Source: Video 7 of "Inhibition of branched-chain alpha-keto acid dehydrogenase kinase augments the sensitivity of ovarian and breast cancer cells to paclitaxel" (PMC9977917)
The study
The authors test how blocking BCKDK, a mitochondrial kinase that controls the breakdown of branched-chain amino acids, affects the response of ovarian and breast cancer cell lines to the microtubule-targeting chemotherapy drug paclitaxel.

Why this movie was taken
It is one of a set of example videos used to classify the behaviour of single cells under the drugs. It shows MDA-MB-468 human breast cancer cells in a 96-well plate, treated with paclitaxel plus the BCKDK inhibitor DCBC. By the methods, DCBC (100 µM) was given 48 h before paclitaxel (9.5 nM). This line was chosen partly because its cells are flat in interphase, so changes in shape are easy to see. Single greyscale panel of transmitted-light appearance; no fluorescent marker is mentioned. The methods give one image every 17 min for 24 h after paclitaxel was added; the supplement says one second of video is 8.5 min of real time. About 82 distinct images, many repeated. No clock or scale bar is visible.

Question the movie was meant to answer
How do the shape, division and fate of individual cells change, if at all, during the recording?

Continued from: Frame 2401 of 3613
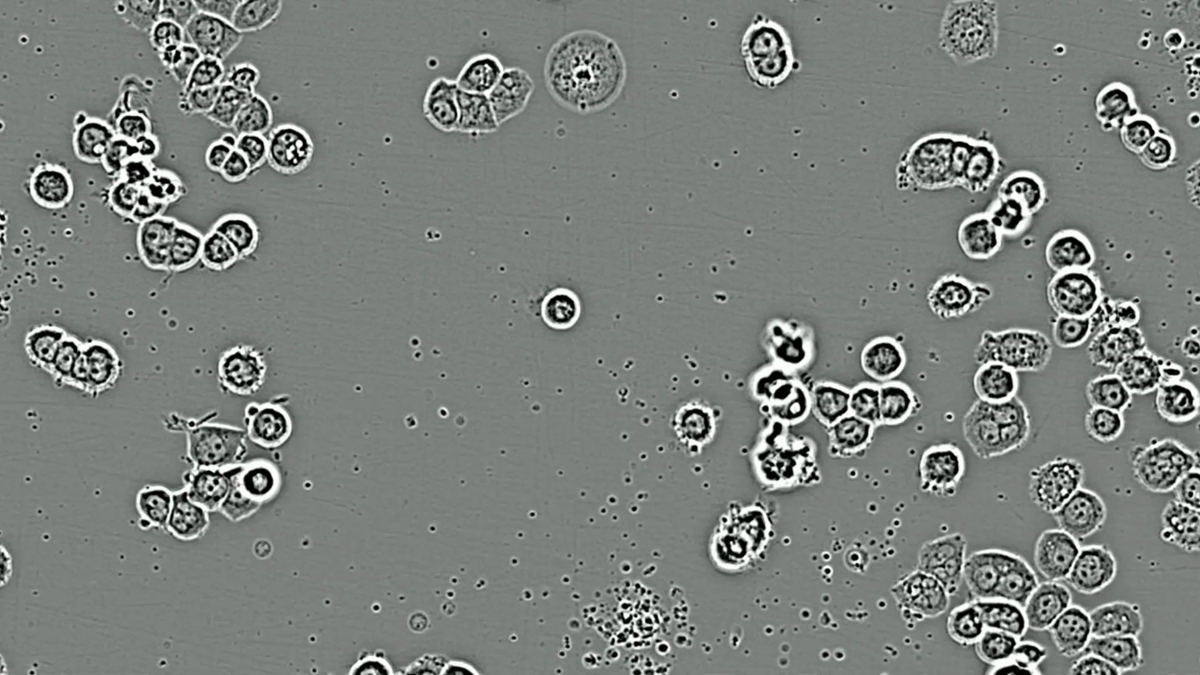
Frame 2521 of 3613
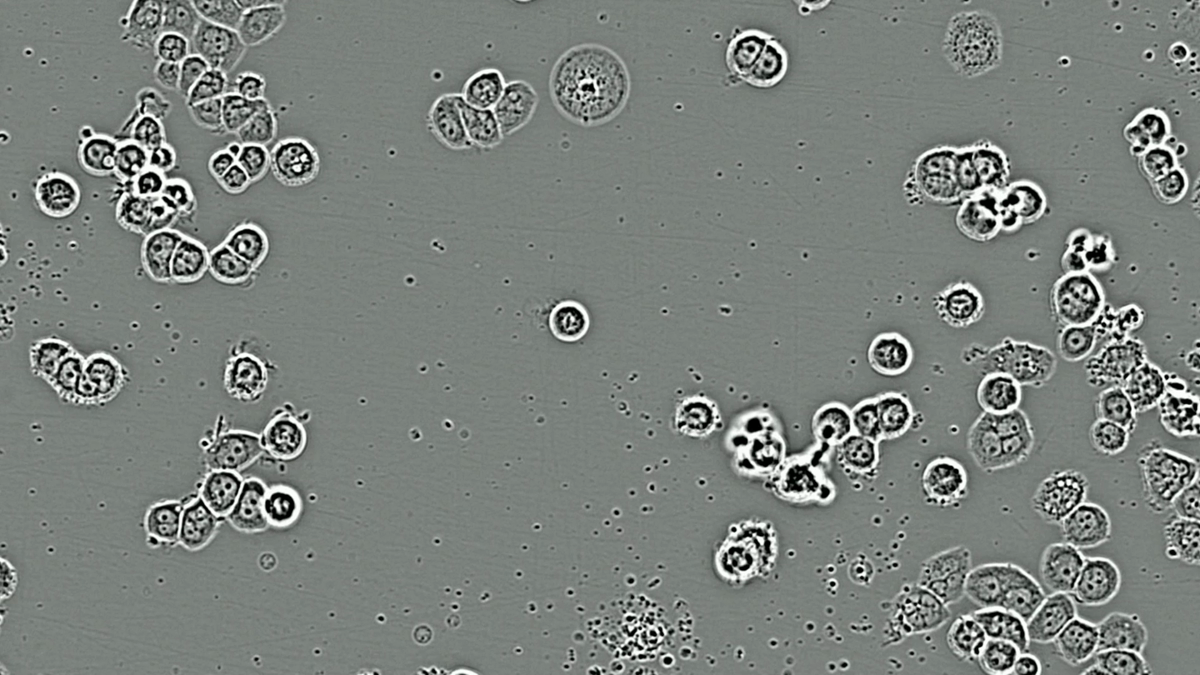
Several rounded cells now break into lobes, and their fate is open. In the left arm of the central-right island, the contracted bodies gather into a cluster of dark globules, while the cell below shrinks, extrudes knobs and stays tethered to its neighbour by a beaded strand; none re-spreads over roughly 35 minutes. Above, a dense cell between two intact neighbours splits into several dark bodies. At the top of the far-right chain, a cell that has been round for hours keeps its smooth outline at first, then becomes lobed within one 17-minute step. Apoptotic contraction would explain these changes, but abnormal division gives the same appearance here, as the lower-left cell showed, so only later spreading or disintegration can decide.

The long-rounded lower-left cell has moved off the flat cell it covered and now lies beside it. Simple overlap fits, but so does release from a cell-in-cell arrangement; in other human epithelial cells, mitotic rounding can itself drive one cell into another (PMC5505699).

In the right-hand trio, the flat body keeps about three nuclei within one outline, favouring a multinucleated cell. Its rounded companion has no visible nucleoli but has not divided, so prolonged mitosis is probable rather than proven. Elsewhere, the left-hand cell briefly elongates and rounds again.

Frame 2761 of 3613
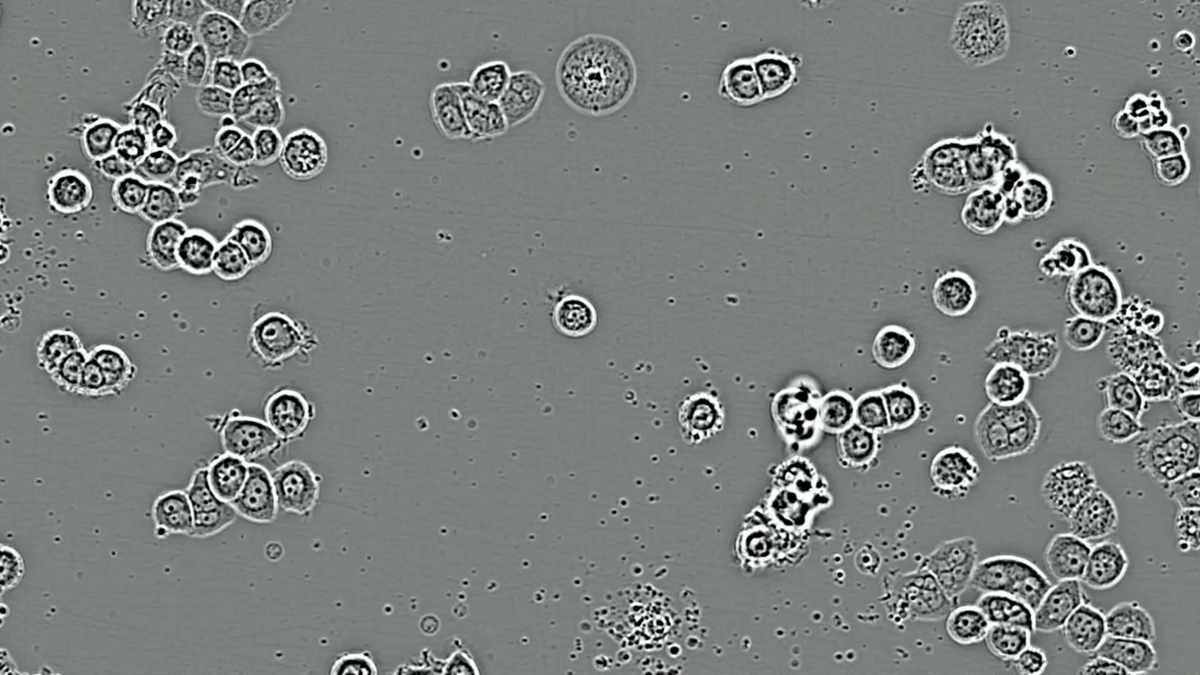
The long-rounded lower-left cell finally leaves its arrested-looking state without dividing. It stays bright and dark-centred for the first image step, then within about 17 to 35 minutes shows nucleoli and flattens into one attached, nucleated cell. After about 12 hours, this fits mitotic slippage: cyclin B is probably degraded slowly despite checkpoint signalling, letting the nucleus reform and adhesion return. But this cell long lay on or inside another, so release of an inner cell that then spread is an alternative. Its former partner probably divided abnormally, so touching cells took different exits; without a DNA label, neither arrest nor ploidy is proven.

In the upper-left chain, dense bodies become nucleated cells and one spreads thinly, further supporting survival after abnormal division. By contrast, the contracted central-right cells shift and gather at the chain's end and against the body below, still as dark globules, so death remains possible there. The top cell of the far-right group breaks into small spheres, its fate unresolved.

In the right-hand trio, the dark lines inside the flat body separate its nuclei and lack the bright edge of a border between cells, so it still reads as one multinucleated cell. Its round companion remains undivided.

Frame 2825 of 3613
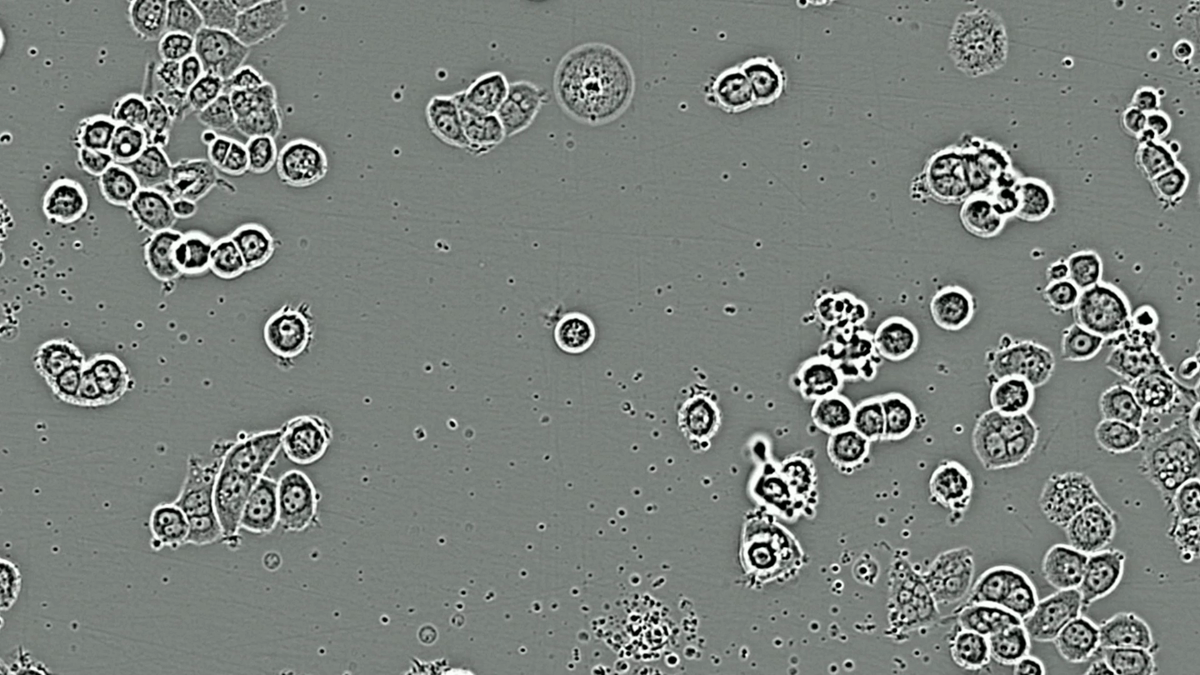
The packed central-right globules now loosen, and abnormal division is showing more clearly elsewhere. In one image step the globules open out, leaving one dark-centred round cell at the chain's end and two clumps of dark bodies that string out toward a formerly solitary round cell. None has flattened yet, so separating apoptotic fragments and unspread products of abnormal division both remain possible. The dense cell below pushes out a narrow-necked knob, probably a large bleb, while its underlying neighbour keeps a clear nucleus.

On the far right, the spheres at the top become discrete and dark-centred, and a cell of the chain below, lobed about an hour and a half ago, resolves into one nucleated body and two smaller ones. Both favour unequal, multipolar division over death, though small bodies may still be fragments.

In the lower-left cluster, two cells stretch out within the last 17 minutes of this roughly 35-minute interval, one end reaching a rounded neighbour, and the border between the two is no longer visible. They now look like one long outline with two nuclei; overlap, fusion or a very thin border could explain this. The right-hand trio is unchanged.

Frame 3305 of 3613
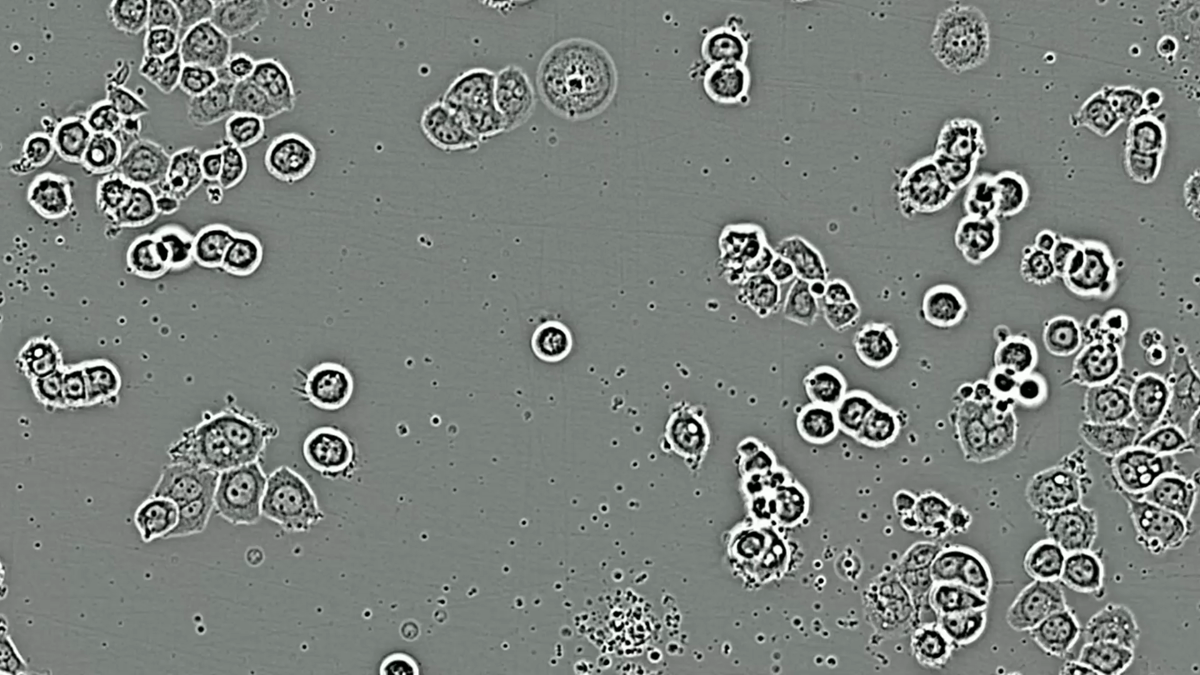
The central-right globules largely re-spread, so most were not apoptotic fragments. The upper clump puts out a ragged, flat skirt early in this interval of about two and a quarter hours, contracts, then resolves into small, attached cells, some with visible nuclei. Abnormal, probably multipolar, division followed by renewed adhesion fits better, though the small dense bodies still among them may be dying or nearly DNA-free. Lobes staying dense for hours therefore do not score death.

In the right-hand trio, the middle cell, rounded for almost four hours, blebs and then breaks within about half an hour into dense, smooth spheres. Multipolar division after mitotic delay and death both remain possible. The flat body below keeps its three nuclei. The solitary cell nearby, the one that had drawn in its long process and stayed round for about eight hours, also fragments, then partly flattens, while the knobbed dense cell stays lobed, unresolved. The far-right lobed cells become flat, nucleated cells.

On the left, the isolated cell spreads and rounds repeatedly without dividing. The stretched cells below shorten into a flat island whose top body holds two nuclei. Their rounded neighbour, a granular cell that has been spherical for about six hours and is arrowed by the authors, detaches from them and stays round.

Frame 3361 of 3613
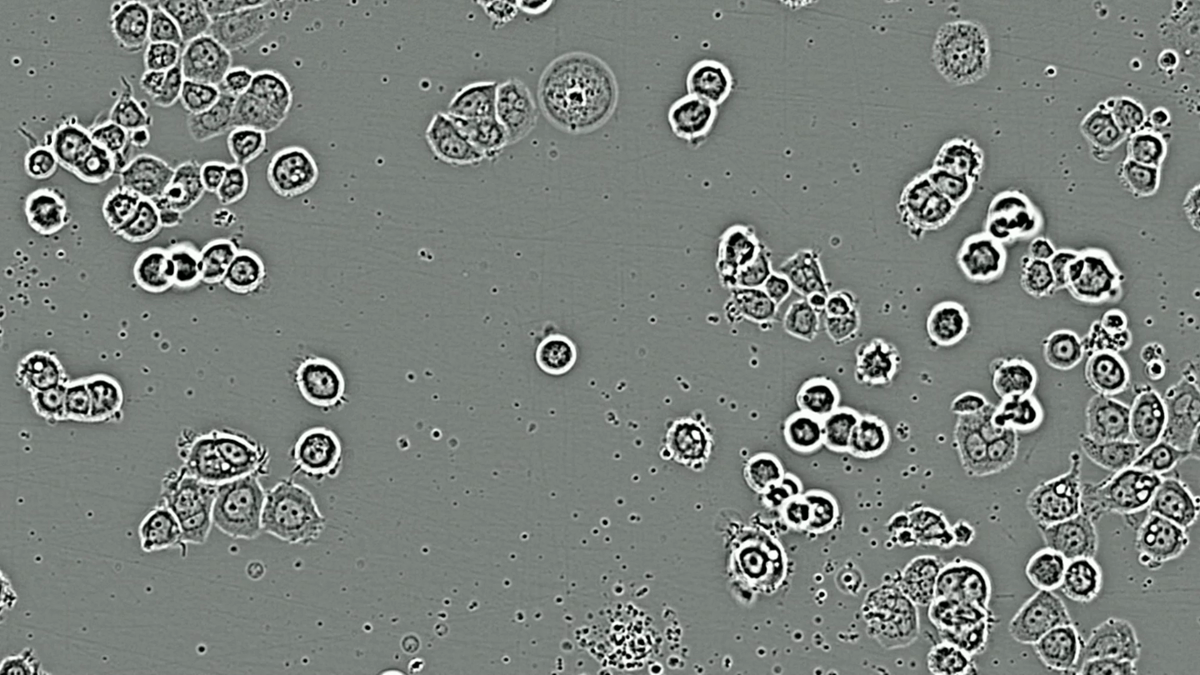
The fragments of the right-hand trio's middle cell partly come back together, which favours survival after an abnormal division or failed cytokinesis over apoptotic break-up. Within one 17-minute step its separate dense spheres give way to one lobed body and a small, textured oval body on the flat neighbour; retracting blebs or daughters still joined by cytoplasm could do this, but overlap hides which. The flat neighbour keeps closely packed nuclei with nucleoli inside one outline, consistent with the multinucleated state it has shown since early in the recording.

Above, a lobed cell and its round partner now share one outline around dark crescents, so refusion, overlap and cell-in-cell uptake all remain possible. The central-right cells that re-spread stay attached and nucleated, supporting survival there. In the dense chain below, packed globules loosen into rounder cells. The nearby solitary cell, a smooth sphere for more than five hours, contracts into a spiky, blebbed body. The island beside the ghost stays flat.

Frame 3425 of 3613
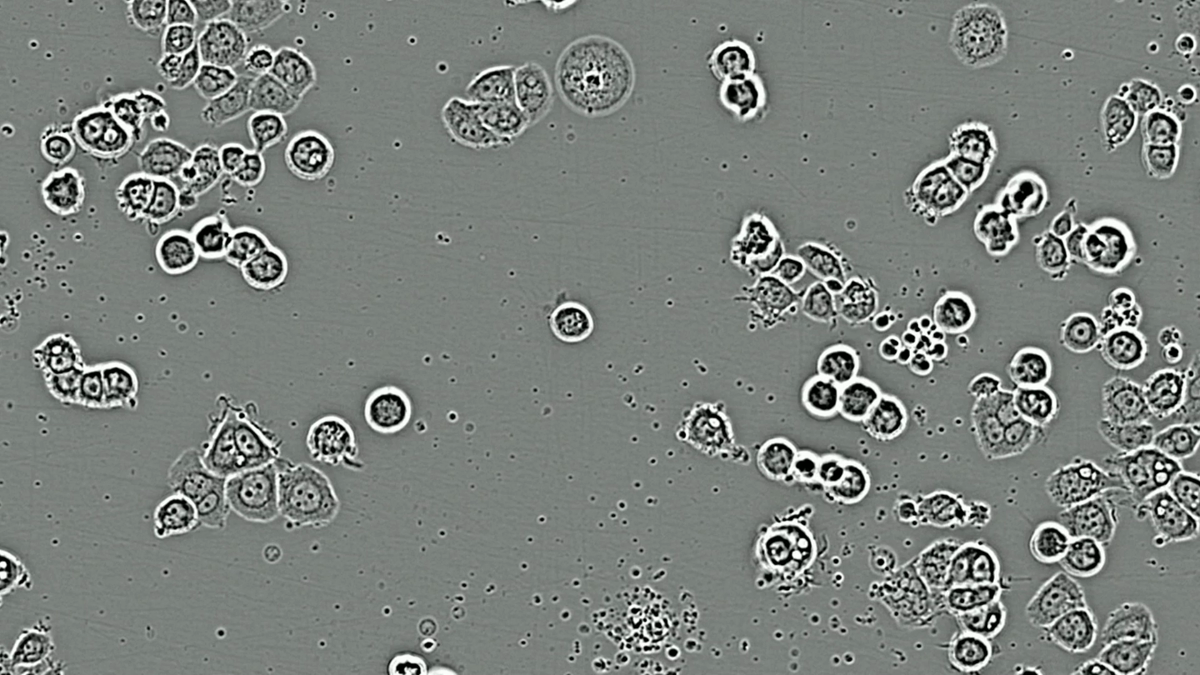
The solitary cell beside the central-right island now undergoes the most convincing apoptosis so far. Within one 17-minute step its spiky, blebbed surface gives way to a loose cluster of ten or more small, dark spheres. Caspase-driven actomyosin contraction probably pinched it into apoptotic bodies; so many small pieces fit multipolar division poorly, although earlier lobed cells did recover and re-spreading could still overturn this. It had been a smooth sphere for more than five hours, so death during a mitotic delay is plausible, but a mitotic state was not proven in this cell.

In the right-hand trio, the lobed body smooths into one rounded cell with patchy contents, so retracted blebs or failed cytokinesis fit better than death. Its flat neighbour still holds about three nuclei with nucleoli in one outline, consistent with multinucleation. Above it, the crescent-filled cell becomes rounder while its partner turns knobbly, making uptake less likely, though overlap remains possible.

Shape cycling continues: in the lower-left island the rounded top body flattens into an angular form with two nuclei, whereas the upper end of the central-right island contracts into a dense, ragged body.

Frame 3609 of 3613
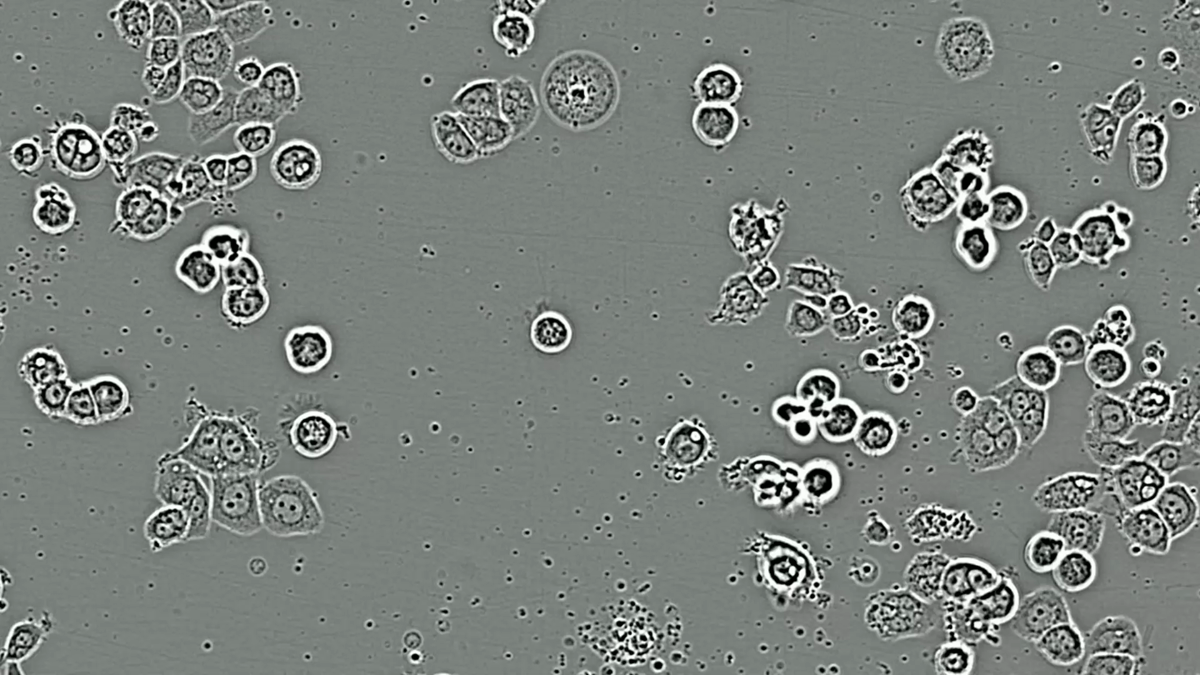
Failed division into multinucleated survival becomes clear as the recording ends. In the right-hand trio, the patchy rounded cell flattens within one 17-minute step into an attached cell with several nuclei. After nearly four hours rounded, then lobing and recoalescence, this favours a reversed, probably multipolar, cytokinesis over death; one small round body stays beside it. Its neighbour remains multinucleated, while the other round cell moves away undivided.

Nearby, one cell in the four-cell chain becomes lobed and leaves at least two small, smooth bodies over about 35 minutes. Above, the crescent-filled cell separates into several dark-centred bodies as its knobbly partner rounds smoothly. Paclitaxel-disrupted spindles probably underlie abnormal division in both cases, but neither set of products has re-spread, so death remains possible.

The many-sphere cluster becomes ragged without re-spreading, supporting apoptosis. The cell near the lower right that fragmented and partly flattened also loses a knob and becomes granular, probably dying. The upper-middle pair bulges, then recovers two round outlines, a reminder that blebbing is reversible.

The isolated central cell ends round, single and undivided, as it has been for nearly all of about 17 hours. Fates are therefore still diverging at the end; this movie alone cannot show what DCBC contributed.

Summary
MDA-MB-468 cells normally spread in interphase, round for mitosis, divide and re-spread. Paclitaxel suppresses spindle microtubule dynamics, so the checkpoint can delay division. The movie holds 61 images; at 17 min each it covers about 17 h. Nonmitotic cells retracted by 2 h, and some then repeatedly spread and rounded, probably through changing adhesion and actomyosin tension. The island beside the swollen ghost, after a division there near 2.3 h, flattened by about 4.5 h and stayed attached.

A rounded lower-left pair took different exits. One cell lost its nucleoli near 0.6 h, lobed at about 7 h and became two attached cells by about 9.5 h, fitting multipolar division with partly failed cytokinesis. Its partner stayed round for about 12 h, then flattened undivided near 12.5 h, fitting mitotic slippage or release from another cell. A granular lower-right cell rounded near 3 h and split in two near 7.7 h. Central-right cells contracted near 11 h and stayed globular, yet many re-spread by 15.5 h. A solitary cell nearby broke into many small bodies near 16 h, probably by apoptosis. A right-hand cell rounded near 11 h, lobed near 15 h, drew together and flattened with several nuclei by 16.5 h. The isolated central cell stayed round and undivided almost throughout.

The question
The movie answers this partly. The authors' arrows point to the lower-left pair area and the central cell at the start, and to a rounded left-hand cell near 14 h, so prolonged rounding is probably what the clip illustrates. Single cells also show reversible shape change, division, probable multipolar division (frames 1505–2105), probable slippage (2761), recovery after lobing (2825–3305), probable apoptosis (3425) and failed cytokinesis ending in multinucleated survival (3305–3609).

Many assignments remain uncertain because cells overlap, interphase cells also round and no label marks DNA or caspase activity. Images 17 min apart can miss fast steps, and some fates remain open. The companion paclitaxel-only movie also shows cells rounded for hours, lobed cells that give small attached products, and fragmentation, so none of these behaviours is unique to the combination. One field per condition cannot give frequencies, so no change can be assigned to DCBC.

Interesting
Touching rounded cells took different exits from apparent arrest. In other cancer lines, slippage and death compete stochastically as cyclin B falls (PMC3006339), so neighbours need not agree. I am fairly sure the exits differed, less sure of the mechanism, because the partner may have lain on or inside another cell. Tracking histone H2B and cyclin B1 reporters with a membrane label in many pairs would test it.

Lobed, dense cells could stay contracted for hours and then spread, sometimes as fewer cells than lobes. Partial cytokinesis failure, known from multipolar divisions (PMC10602348), explains this better than committed death. Elsewhere, two flat lower-right cells lost their shared border near 10 h and two compact right-hand cells shared one outline from the first 17 min, so rejoining may be common. Recovery is well supported for several cells; true fusion is not. Live DNA, membrane, caspase and membrane-integrity reporters could separate these states.

The left-hand isolated cell spread and rounded repeatedly, whereas the island beside the ghost stayed flat. Cell–cell adhesion may stabilise shape when microtubules are altered. Confidence is low, because few cells were compared, the isolated central cell barely spread at all and other islands retracted. BCKDK itself has been reported to support focal adhesions and loosen cell–cell junctions in breast cancer cells (PMC10352378), so DCBC could act here too. Measuring shape against contact number, with E-cadherin depleted in this line (as done in PMC5530912) and with drug controls, would test this.

